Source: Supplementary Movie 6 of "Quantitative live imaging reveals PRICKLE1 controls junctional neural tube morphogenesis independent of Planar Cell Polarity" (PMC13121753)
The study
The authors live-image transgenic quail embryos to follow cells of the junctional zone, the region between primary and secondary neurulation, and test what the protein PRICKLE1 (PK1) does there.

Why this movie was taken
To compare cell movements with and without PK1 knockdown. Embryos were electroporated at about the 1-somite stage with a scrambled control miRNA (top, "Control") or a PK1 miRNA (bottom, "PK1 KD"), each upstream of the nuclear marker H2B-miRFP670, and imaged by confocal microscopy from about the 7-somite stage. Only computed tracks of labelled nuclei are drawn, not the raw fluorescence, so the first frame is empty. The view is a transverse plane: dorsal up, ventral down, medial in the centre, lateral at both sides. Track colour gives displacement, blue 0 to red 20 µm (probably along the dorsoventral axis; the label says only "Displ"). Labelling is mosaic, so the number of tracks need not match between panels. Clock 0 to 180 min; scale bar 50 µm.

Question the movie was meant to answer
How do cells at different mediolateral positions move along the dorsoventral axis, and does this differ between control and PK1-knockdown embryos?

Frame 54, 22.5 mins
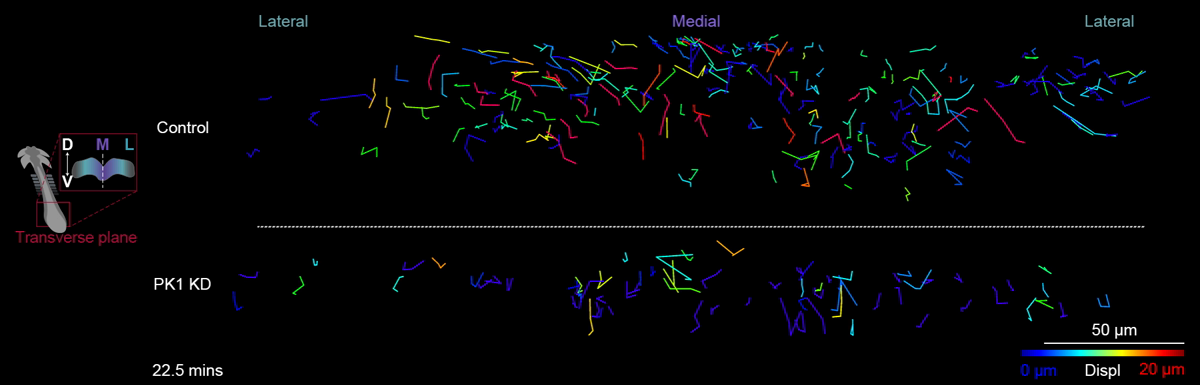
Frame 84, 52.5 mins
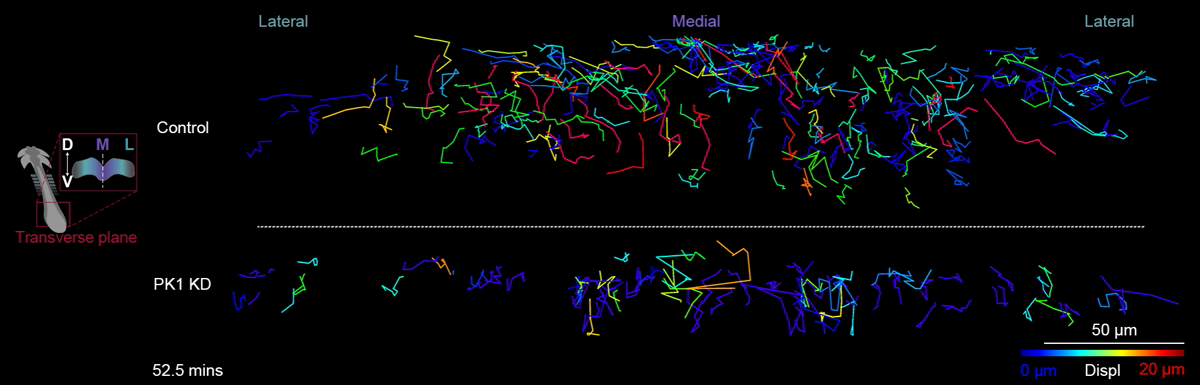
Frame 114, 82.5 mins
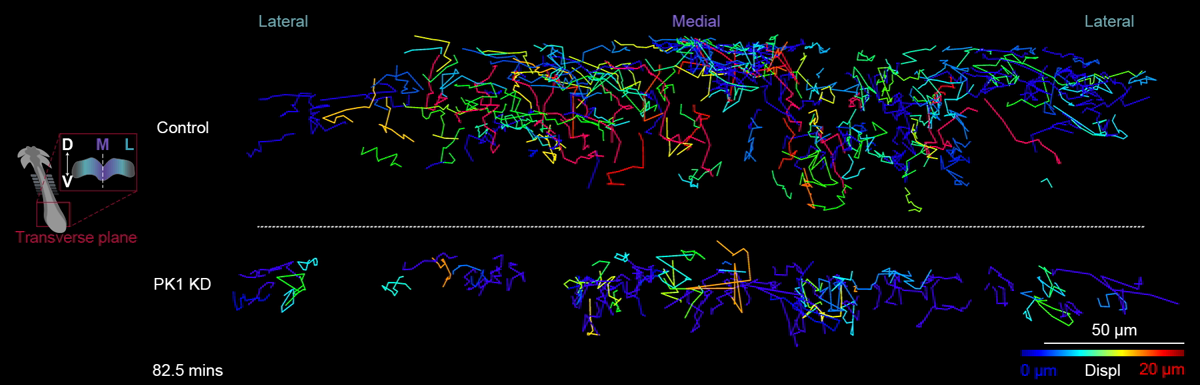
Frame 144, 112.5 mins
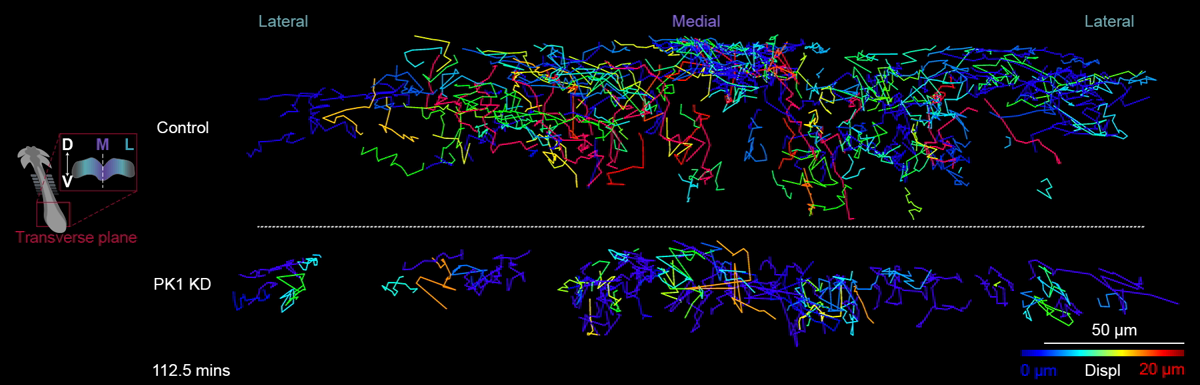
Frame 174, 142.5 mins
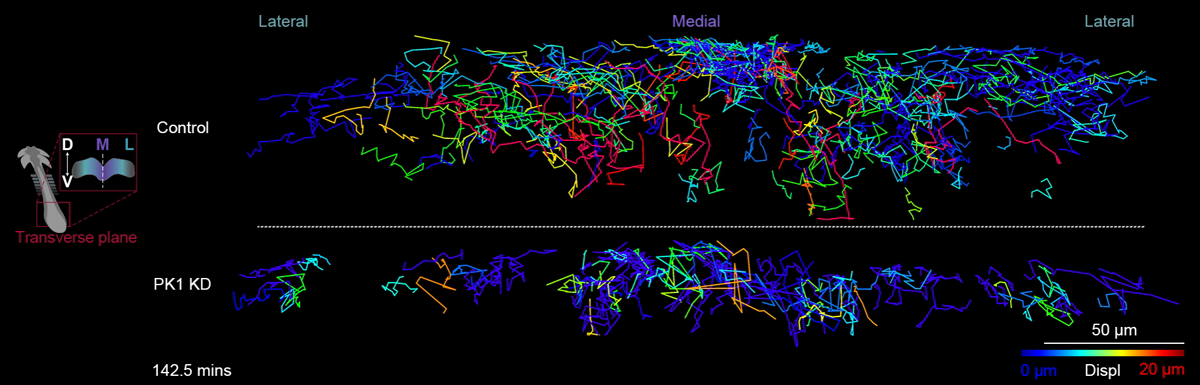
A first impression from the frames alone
Descent is strongest beside the midline, while a superficial midline group mostly stays dorsal. Frames: a dense group of mostly low-displacement nuclei keeps jostling at the dorsal midline to the end, while large movers sink mainly on the medial flanks. The group is not uniform, since some midline nuclei and its right edge include large movers. Established: earlier chick work describes superficial midline cells ingressing here. Inference: the midline cells may be a retained or later-leaving pool, may be replaced from the sides, or may already have lost their ingressing members. A simple medial-versus-lateral split would miss this paramedial peak.

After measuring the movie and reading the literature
Quiet dorsal midline cluster seen in one embryo
In one control quail embryo a small group of surface nuclei near the midline shows little recorded sinking while many nuclei on both sides sink more, but the difference depends on where the midline is drawn, is not significant in the movement I could measure, and is not clearly seen in the other control embryos shown.

The decisive test, whole nuclei matched for starting depth around an anatomical midline in several embryos, cannot be run on this movie. It shows drawn tracks from one control embryo, and I recovered fragments of them.

Within that limit, the reader saw something real. Colour follows measured ventral displacement (rho 0.65), so blue means little descent or upward movement. In the superficial layer 0-24 um right of the midline label, about 15 of 25 fragments are blue and only 1 of 25 is a large mover, against an average near 7 um on the flanks (p=0.0003, windows chosen after looking, fragments not independent). Large movers lie next to the patch, so the group is mixed at its edges. Its number of line segments holds at 24 to 21 while other superficial segments fall from 76 to 41.

The stronger claim, that descent peaks beside the midline, is not secured. With the midline at its label, the adjusted central effect is -0.6 um with an interval spanning zero; moved 10 um right it is -3.8. Measured displacement shows no significant effect at either position. Deeper fragments at 12-24 um are quiet too, one flank bin is also quiet, and strong descent spreads over a broad medial region. S5, the one other transverse control movie, has only a non-significant dip in colour, and its central nuclei descend quickly. Supplementary Fig. 3b shows no evident quiet clump by eye.

The paper prints this map in Fig. 3i and bins descent finely in Fig. 3j, where the innermost control bin is about 4 um and the next about 5 with overlapping errors. At the earlier stage the innermost bin is highest (Fig. 3c). It does not discuss the patch in the passages I read.

My reading, which is inference, is local heterogeneity inside a broad descending region: nuclei at different stages of waiting and leaving, stacked from all anteroposterior levels, with short tracks reading as low displacement. SLUG-reporter cells leaving near the midline fit this, but refilling from the sides accounts for only 21% of fragments ending in the patch. Chick anterior-streak tracking already found 65% of cells staying over 7 hours and 35% leaving in 1-3 hours (PMC8260230), so mixed behaviour is a known kind of result in a neighbouring tissue. What remains new is one patch in one embryo. Retention, replacement and prior departure are all untested.

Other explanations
1. A retained or late-leaving midline pool (about 10%). For: about 15 of 25 patch fragments blue; segment number held while the rest of the surface declined; none of 28 midline fragments ended below 20 um (v 5% of 57 flank). Against: that last difference is too small to use; rate p=0.24; S5 not clear; no marker or whole-cell follow-up.
2. Midline misplaced, so no central dip (about 15% as sole explanation). For: at the label the superficial bins read 6.4, 3.5, 7.7 um; shifted 10 um right 3.7, 8.0, 5.5; shifted left 7.5, 5.3, 6.0. Against: the patch really is the most crowded dorsal spot and may mark the true midline. Anatomical midline not drawn.
3. Survivorship, the ingressing members having already left (about 5% as sole cause). For: deep fragments at -12..0 um have high colour, 13.2 (n=12). Against: not tested; fragments starting in the first third already show the contrast (4.6, n=14 v 8.8, n=39), which is compatible with departure before imaging.
4. Whole-surface drift: cannot easily make a local contrast, and the authors state that the registered dorsal surface is stationary (Supplementary Fig. 3b).

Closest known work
Nearest outside paper opened: PMC8260230, chick anterior primitive streak: 65% of tracked cells stay over 7 h and 35% ingress within 1-3 h, with limited ingression keeping a superficial progenitor pool. Same: leaving and staying cells mixed at the surface midline. Different: anterior streak, other stages, mesodermal and neural fates; no paramedial comparison.
PMC13121753 (source, opened): the same map and the binned plot; does not name the patch.
PMC11519809 (opened): resident node cells retained while streak cells leave; neighbouring region.
PMC4029171 (search abstract only): single-cell ingression in a streak with changing composition.
The original chick junctional-neurulation paper was not found in the open set, so the reader's 'established' statement was not checked.
Left as new: only the observation that one 7-9 somite junctional-zone embryo has a quiet superficial patch near the midline.

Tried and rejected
First extraction cut the top 48 pixels, losing the most superficial lines; redone from 28 pixels, and no number from it is used. Midline shifts of -10, 0 and +10 um gave different answers. A regression on colour was positive only at +10 um; on measured displacement it was null at both positions tested (0, +10). Step-by-step descent: 0.21±0.11 v 0.46±0.11 um per step at +10 um, 0.44±0.13 v 0.42±0.09 at the label. Lateral refilling: 21% of 33 fragments v 24% of 33 in S5, so no special signal. Fragment end depth: too few events. Movies S4, S7 and S8: no depth.

